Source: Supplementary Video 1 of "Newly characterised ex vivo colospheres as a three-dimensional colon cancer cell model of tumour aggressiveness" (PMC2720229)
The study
The authors mechanically mince human colorectal tumour tissue, without enzymes, place the pieces in short-term culture and study what the material does there. For a reproducible supply they use XenoCT320, a human colon cancer xenograft passaged under the skin of nude mice, and compare it with cell lines from the same patient's tumour.

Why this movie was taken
To follow the dynamics of freshly dissociated XenoCT320 tissue in culture. Tissue was cut with a scalpel, crushed with a syringe plunger and kept at 37°C in 8% CO2. It is a single-panel, greyscale transmitted-light time-lapse in 2D, with no fluorescent marker or stain; the xenograft tissue can also contain mouse stromal cells. The methods state one image every 4 min for 65 h; the printed clock (read as hours:minutes) runs from 00:00 to 62:40 over about 377 distinct frames, so about 10 min per distinct frame in this file. Time 0 is after dissociation. Scale bar 100 µm.

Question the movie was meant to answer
How do tissue fragments and single cells behave, and do their shape, size and arrangement change, over the days after dissociation?

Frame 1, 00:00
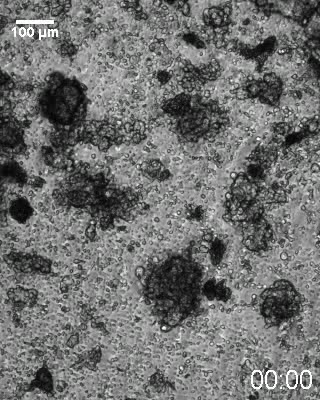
Colorectal carcinoma cells are epithelial: in other work they adhere through E-cadherin junctions, polarise and often build glands around a lumen. Scalpel and plunger tear this tissue without digesting its adhesion proteins, so the carcinoma cells can come away as still-joined groups, along with single cells, debris and probably blood cells and mouse stroma. The experiment asks what these pieces do once they lose their matrix and blood supply: die, disperse, attach and spread, or use their remaining junctions and contractile cortex to reorganise.

At time 0 the tissue is freshly broken and very mixed. Most fragments are irregular, with ragged edges where individual rounded cells still stand out, as in the loose, elongated clusters below the dark ring-like fragment. The larger pieces reach about 150–200 µm, while others are already compact and roughly round. The ring-like fragment has a paler interior inside a dark rim, possibly a piece of gland with its lumen, though thickness could give the same look. Contrast comes only from absorption and scattering, so the darkest pieces may be dense, thick or necrotic. Between fragments lies a carpet of particles of about 10 µm or less, single cells and debris whose viability and species cannot be told here.

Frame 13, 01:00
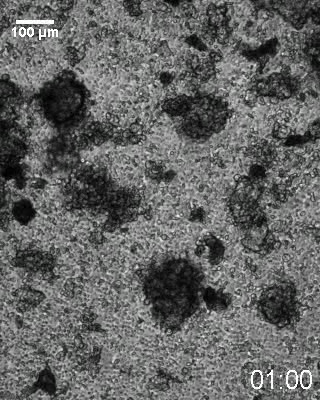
Some carcinoma cell groups are already becoming continuous at their edges, within an hour and too fast for growth by division to explain it, but they are not yet clearly shrinking. In the loose cluster with a dark lobe in the upper centre, the pale, loosely packed cells on the side away from the lobe become an evenly dark mass with a less ragged edge, much of it within the first half hour. Its footprint, lobe included, stays near 17,000 µm². The large central fragment draws in its lower tip and becomes rounder, with only about 4% less area, and the upper part of the elongated cluster to its right gains a smoother outline. Probably surviving cadherin junctions spread between neighbours while cortical actomyosin tension smooths the exposed surface. Cells settling onto the clusters and a change of focus could cause much of the darkening, because the whole field also sharpens during this hour.

The response is uneven. The loose strand below the ring-like fragment separates into two parts rather than rounding as one, so weakly joined cells may still be shifting. The densest angular pieces keep their shapes, as expected if they are dead or matrix-rich. No outgrowth onto the substrate is visible.

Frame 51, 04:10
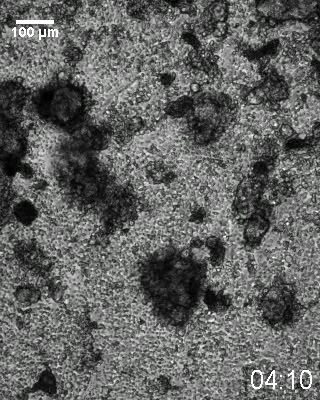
The carcinoma cell groups are moving from loose heaps of separate cells toward continuous, smooth-edged tissue, but at different rates. The elongated cluster on the right shows it best: its bubbly cell outlines merge over about three hours, and its lower end draws into a compact oval with a sharp rim. A ragged patch near the upper right and a small group at the lower left also shorten into rounder bodies. Probably the outer cells are sealing their junctions and sharing cortical tension, so the group now behaves as one surface. The paler centres could be thinner tissue or early lumens; this view cannot decide.

Below the ring-like fragment, loose material draws into a nearly continuous column with the large mass beneath it, so fragments may be joining as well as rounding, although overlap in depth could mimic contact.

Smoothing does not yet bring general shrinkage. The upper-centre cluster stops darkening: its middle pales, rounded cells still fringe it, and its footprint stays near 17,000–18,000 µm². The large central fragment even covers about a sixth more area than at 01:00, perhaps by loosening or flattening, with blur a smaller possibility. The dense angular pieces remain largely unchanged.

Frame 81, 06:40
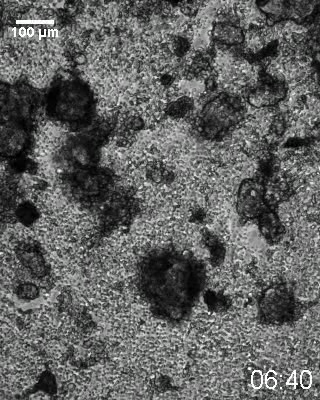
The carcinoma cell groups are now acquiring continuous outer boundaries, which suggests that surface cells have sealed together and are sharing cortical tension. The upper-centre cluster goes from a ragged heap to an oval with a distinct rim and separates from its dark lobe around 05:20, so that lobe was only weakly joined. Its upper-right neighbour develops a smooth, curved lower edge, and the ragged lower-left patch becomes a defined oval. In the elongated pair on the right, the upper body sharpens while the lower one swings sideways. Small bright spots in the upper body could be early lumens or vacuoles.

Cell-poor patches open beside several of these groups, probably because moving or contracting tissue drags loosely attached cells and debris with it.

The ring-like fragment shifts and loses its pale centre, weakening the lumen reading, though rotation could explain this. One dark elongated piece near the top also becomes round, by contraction or by turning end-on, so darkness alone does not mark dead tissue.

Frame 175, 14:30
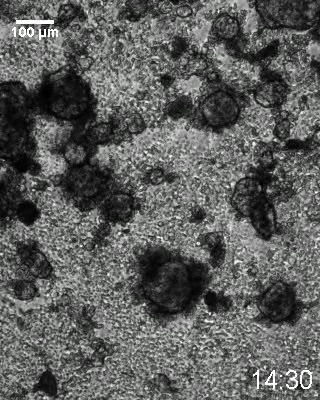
The carcinoma cell groups are now rounding into spheroids and separating from material that does not join them. The upper-centre cluster has a nearly complete rim by about 09:20 and is an almost circular body, roughly 100 µm across, by 12:00, with loose material left outside. In the large central fragment, a smooth-edged round body emerges while dark, ragged material remains as a cap around it. The squarish lower-right fragment likewise rounds up. Probably cohesive, living cells tighten under shared cortical tension and exclude dead or poorly adhesive cells and matrix, although rotation or focus could also expose a rim.

The column below the ring-like fragment resolves into separate round bodies, so my earlier suggestion that it was joining into one mass looks wrong. On the right, the lower body lengthens against its neighbour; contact or overlap fits, but fusion is unproven. Small spheroids also form from loose patches, whereas the densest angular pieces stay inert. Little enlargement accompanies the rounding, which favours reorganisation over growth.

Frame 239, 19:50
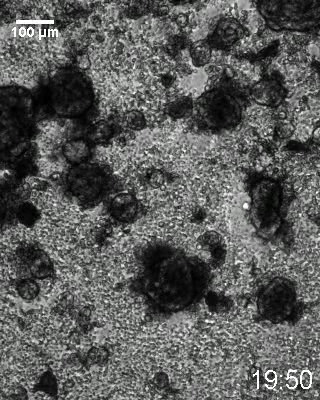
The carcinoma cell groups are still forming spheroids, and one neighbouring pair now behaves as a single body. On the right, the boundary between the two bodies fades from about 17:10. By 19:00 they share one outline with a short tail, and by 19:50 they form one dark, narrower oval beside a newly bared strip. This strengthens the case for fusion, probably through new cadherin junctions and shared surface tension. The last step takes only about 20 minutes, however, so the pair may have rolled or overlapped as well as contracted.

Other groups are rounding too: the body at the foot of the column gains a complete rim, and loose patches near the top and bottom become small ovals. The ring-like fragment now shows a round, rimmed body about 130 µm across, with a dark lobe left outside it.

The upper-centre spheroid darkens from about 15:30 while the open field keeps its brightness, and a fringe of cells partly hides its rim, perhaps from thickening, recruitment or shedding; a dying core remains possible. The large central fragment keeps its ragged cap. A curved rim still bounds its lower side, although a smaller oval now shows inside it, possibly a second epithelial lobe. Angular pieces remain inert.

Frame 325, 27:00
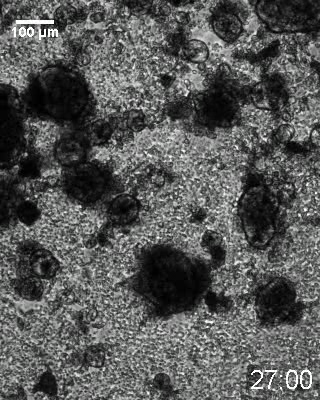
The fused pair on the right is now behaving as one epithelial spheroid. From 19:50 it stays a single body with no internal boundary returning. By 24:40–25:50 its uneven edge has become a nearly continuous smooth rim, and it then broadens into an oval. That persistence supports fusion over simple overlap. Its surface cells have probably sealed and are pulling evenly, while dark, ragged material stays outside as a cap at its upper end, as expected if dead or poorly adhesive cells are excluded. The broadening could be relaxation, rotation or fluid uptake, so it is not proof of growth.

The clearest cyst-like body lies at the lower left. From about 21:30 the upper of two touching spheroids there holds a dark core beside a pale crescent, inside a sharp wall about 75 µm across. A lumen holding shed or dead cells would look like this, though a thicker middle could too. Near the top, one body passes through an angular shape before becoming a rimmed oval beside dark residue. The small spheroid below it turns paler with a thin, sharp rim, another possible cyst.

The ring-like fragment separates from the mass at its left, seemingly taking dark bridging material with it. The upper-centre spheroid remains dark and ragged, so smoothing is neither universal nor irreversible.

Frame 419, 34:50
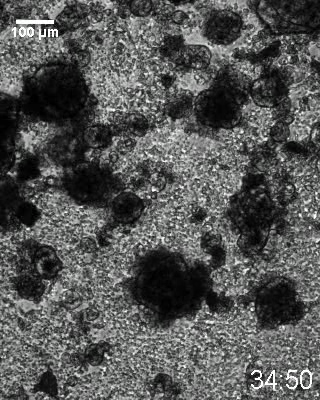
The carcinoma cell groups are still remodelling, and their smooth epithelial surface proves reversible. The fused pair on the right keeps its rim until about 28:20, then roughens by 29:40 and narrows at a waist by 31:00. It ends as a ragged upper mass with a smooth lower lobe, so my account of it as one settled spheroid was too confident. The two bodies may never have merged fully; uneven contraction, shedding of dying surface cells or rotation could also explain this.

The upper-centre spheroid goes the other way: from 28:20 a curved rim re-forms along its lower side and persists while loose material remains above. Its upper-right neighbour also gains a fuller outline, probably as surface cells reseal.

Near the top, the rimmed oval becomes darker, rounder and broader as its adjacent residue disappears, by incorporation or turning. The pale sphere below lengthens late against dark material, weakening a simple cyst reading. Rims in the column come and go, probably with focus or rotation.

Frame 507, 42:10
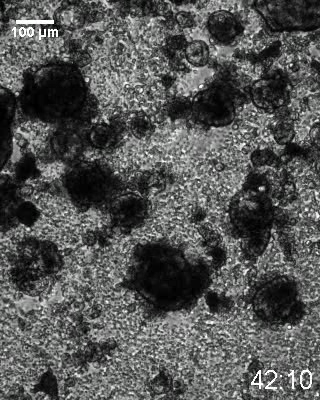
Some carcinoma spheroids now seem to swell and collapse, as a sealed epithelium would if it pumps fluid into a lumen and then leaks. The lower-right spheroid shows this best: it opens a pale, thin-walled bulge by 37:20, shrinks by 38:30, bulges again at 39:40, and is dark and compact by 41:00. In other colonic organoids, CFTR-dependent secretion fills the lumen (PMC10937908). Against this reading, colorectal colonies grown unattached often turn their apical side outward and rarely hold lumens (PMC6519031). Rotation could bring a pale side into view, but not as easily twice with a change in size.

The pale body below the ring-like fragment regains a sharp rim at 38:30, about 75 µm across against about 50 µm at 14:30, then blurs by 42:10. The cyst-like body at the lower left keeps its pale crescent until about 42:00, then dims and roughens at 42:10, perhaps a leak. The pale body near the top rounds up by 36:00 and stays spherical, so my doubt about a cyst there was probably too strong.

Compaction also continues. A loose patch above the right-hand pair becomes a small oval after 39:40, and the central fragment draws in late, leaving a cell-poor strip beneath. The right-hand pair regains a smooth upper rim but keeps its waist, so full fusion remains unproven.

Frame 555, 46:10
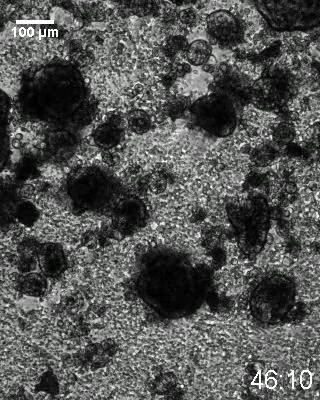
Carcinoma groups keep pulling away from their neighbours, and another spheroid swells and collapses. At the lower left, a gap opens from 42:50 between the two touching spheroids and the loose material beside them. By 46:10 both spheroids have clear rims, and the upper one has become evenly dark, having lost its pale crescent. The two were already distinct bodies, so each is probably tightening its own junctions and cortex more strongly than it binds its neighbour; the lost crescent fits a drained lumen.

The spheroid touching the dark mass above the central fragment opens a pale, thin-walled bulge by 44:10, then shrinks back to a compact body by 46:10. This supports repeated lumen filling and leakage, though rotation remains possible.

The central fragment loses its left-hand spike and becomes rounder around 44:10, under a ragged cap. The lower-right spheroid regains a broad, smooth rim beside a small dark lobe. The right-hand pair loses its waist and becomes a pleated wedge with a smooth lower edge, perhaps a folded, deflated epithelium. Smoothing therefore still alternates with collapse.

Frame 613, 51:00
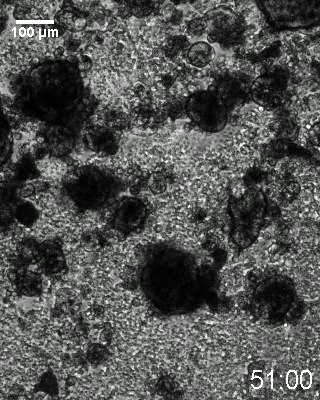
The carcinoma spheroids are still alternating between a sealed, smooth surface and a rough, contracted one, each on its own schedule. The lower-right spheroid keeps its rim until 49:20, then roughens by 50:10 and ends as a smaller dark core in a halo of loose cells. This fits a leaking or shedding epithelium, and the abrupt change again suggests collapse more than gradual death. The lower-left spheroids also lose their rims late and become ragged, so their smooth surfaces were not stable.

The upper-centre spheroid does the reverse: its pointed side draws in from 47:00, and by 49:20 a thin rim bounds a nearly round body, probably through shared cortical tension. The pale sphere near the top enlarges slightly and keeps a sharp wall, supporting a fluid-filled cyst. Its larger neighbour turns granular and, by 48:50, a thin wall arches away from the dark mass, leaving a clear space roughly 10–15 µm wide. Fluid gathering beneath a lifted epithelial sheet is the likeliest reading, though this view cannot show which side faces out.

The right-hand pair smooths around 49:20, then narrows with a scalloped edge and paler middle, consistent with a folded wall around a deflated lumen, though rotation remains possible.

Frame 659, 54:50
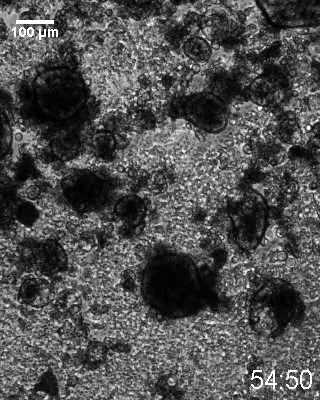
The carcinoma spheroids are still cycling between collapse and resealing, and the lower-right one refills after its latest collapse. A pale area opens along its side at 52:20–53:00, it tightens into a compact, smooth-rimmed body at 53:40, then enlarges into a thin-walled oval with an off-centre dark mass by 54:50. The surviving epithelium has probably resealed and pumped fluid inward again, with the dark part being thicker wall or retained dead cells; rotation cannot be excluded. Its 51:00 state was therefore not terminal.

The lower-left spheroids likewise regain curved rims after shifting against each other, and the lower one now holds a dark mass beside a pale, thin-walled part. The central fragment ends as a nearly circular, rimmed body with less cap, which again suggests that cohesive cells exclude ragged material. The round body inside the ring-like fragment shows its full rim again at 54:50, still about 130 µm across, while loose material has built up around it.

Other surfaces go the opposite way: the upper-centre spheroid draws out into a pear shape, and the pale sphere near the top keeps its size but darkens, so it may be losing clear fluid or gaining cells.

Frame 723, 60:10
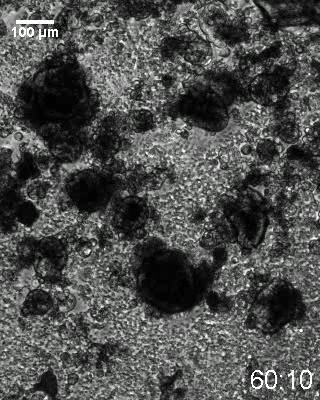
The carcinoma spheroids are still remodelling late in culture, and rounding continues in some while others lose their smooth surface. The spheroid beside the dark mass above the central fragment loses its ragged tail, and from 58:20 it is again a round body with a dark core and a paler outer layer. Probably its cells have drawn into one tensioned shell around denser tissue or retained dead cells, though a thicker middle would look the same.

The lower-right spheroid tightens to a smooth outline by 56:40, broadens again, then becomes angular and rough, consistent with another leak or contraction. The pale sphere near the top loses its complete sharp wall, so that possible cyst was not stable. Its larger neighbour goes the other way: a thin wall now stands about 20–25 µm off the dark mass along one side, with a clear space between, suggesting that fluid keeps collecting there. Loose material hides most of the rim of the ring-like fragment from about 57:30, leaving an upper arc at 60:10.

The central fragment stays round with a dark lobe at its side. The dense piece that had touched this lobe since about 44:10 is nearly clear of it again, so contact has not become firm adhesion. The right-hand pair remains narrow and develops parallel bands, probably a folded epithelium.

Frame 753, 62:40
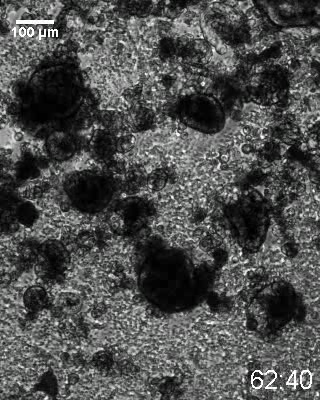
The carcinoma groups end the movie still remodelling, but several now have smooth, closed surfaces. The upper-centre spheroid changes most: its pleated, partly hidden edge becomes a compact oval with a continuous rim by 61:50, which persists to the end, probably because its surface cells have resealed and pull evenly. A small lower-left body likewise tightens into a sphere. The lower-right spheroid roughens around 61:20, then regains a curved wall around a pale region by 62:20, consistent with another refilling, though rotation could contribute. With its pale region and attached dark lobe it now covers about twice the area of its starting fragment, roughly 23,000 against 11,000 µm². Near the top, the thin wall still stands away from the large dark mass.

The spheroid beside the dark mass loses its pale outer layer and frays around its core, so the single tensioned shell I inferred was not stable. A nearly full rim returns around the ring-like fragment, while the right-hand pair briefly opens into a rimmed oval at 61:20 and folds again.

The central fragment remains round, the angular pieces stay inert, and no sheet spreads over the substrate. Over 62 hours, rounding and reversible surface remodelling are clear, and at least one body enlarges. Fluid, flattening or recruited cells could explain that as well as division.

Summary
Colorectal carcinoma cells torn from the xenograft without enzymes behave as pieces of epithelium. Joined cells probably use remaining junctions and actomyosin tension to smooth and round their exposed surface. At 00:00 most fragments are ragged, with individual rounded cells visible. Edges become more continuous within hours without a clear loss of area, and by 06:40 several groups have continuous rims. By 12:00 the upper-centre cluster is nearly circular, about 100 µm across. In other work, colorectal spheroids sheared mechanically with their cell contacts kept also regain smooth shapes within a few hours (PMC5882311).

This order is not permanent. The right-hand pair appears to join by 19:50 and is smooth by 25:50, but is rough at 29:40, waisted at 31:00 and folded by 51:00. A lower-left spheroid holds a dark core and pale crescent from about 21:30 until 42:00. From about 37:00 the lower-right spheroid swells and collapses repeatedly, probably by filling and leaking a lumen. The central fragment ends as a round, rimmed body with a dark lobe beside it, and the upper-centre body as a smooth oval. The densest angular pieces hardly change. Rotation and focus limit the reading of individual rims, but not the overall shift toward rounded bodies.

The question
The movie answers the question clearly for shape and partly for the rest. Many ragged fragments become compact, smooth-edged spheroids: compare 00:00 with 06:40, and follow the upper-centre cluster to 62:40. Arrangement changes too, as groups separate, move and perhaps fuse (19:50), but fusion is unproven. Size differs between bodies. The lower-right one roughly doubles its projected area, from about 11,000 to 23,000 µm², on top of its swelling and shrinking. The rimmed body in the ring-like fragment stays near 130 µm. The smooth central body (about 145 by 170 µm at 54:50) is no larger than the starting fragment, although with its cap and lobe the whole covers about 40% more area. Fluid, flattening, recruited cells and division cannot be told apart. Single cells are not resolved: they cannot be followed in the particle carpet, nor can carcinoma cells be told from mouse cells or dead cells. No marker shows viability, division or junctions.

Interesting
1. The lower-right spheroid swells and collapses repeatedly (37:20–41:00, 54:50, 62:20), another bulges at 44:10, and a thin wall lifts off a dark mass near the top from 48:50. This could mean that the epithelium keeps enough polarity to pump fluid into a lumen until it leaks. Moderate confidence: rotation could contribute, and unattached colorectal colonies often turn apical side out and rarely form lumens (PMC6519031). Test with a fluorescent dextran leak assay, an apical marker, confocal volume measurement and a CFTR inhibitor or forskolin.

2. Smooth surfaces are lost and regained within hours, as in the right-hand pair and upper-centre body. Either contractility fluctuates or dying surface cells are shed and the surface reseals. I am confident of the shape changes, less so of the cause. Test with E-cadherin and myosin imaging, a caspase reporter, and blebbistatin or a ROCK inhibitor.

3. Dark, ragged material often sits as a cap beside a smooth body, as on the central and ring-like fragments. Cohesive carcinoma cells may exclude dead cells, stroma or matrix. Low to moderate confidence, because caps change and rims can be hidden. Test with viability dye, human-specific EpCAM, a mouse stromal marker and collagen staining in 3D.

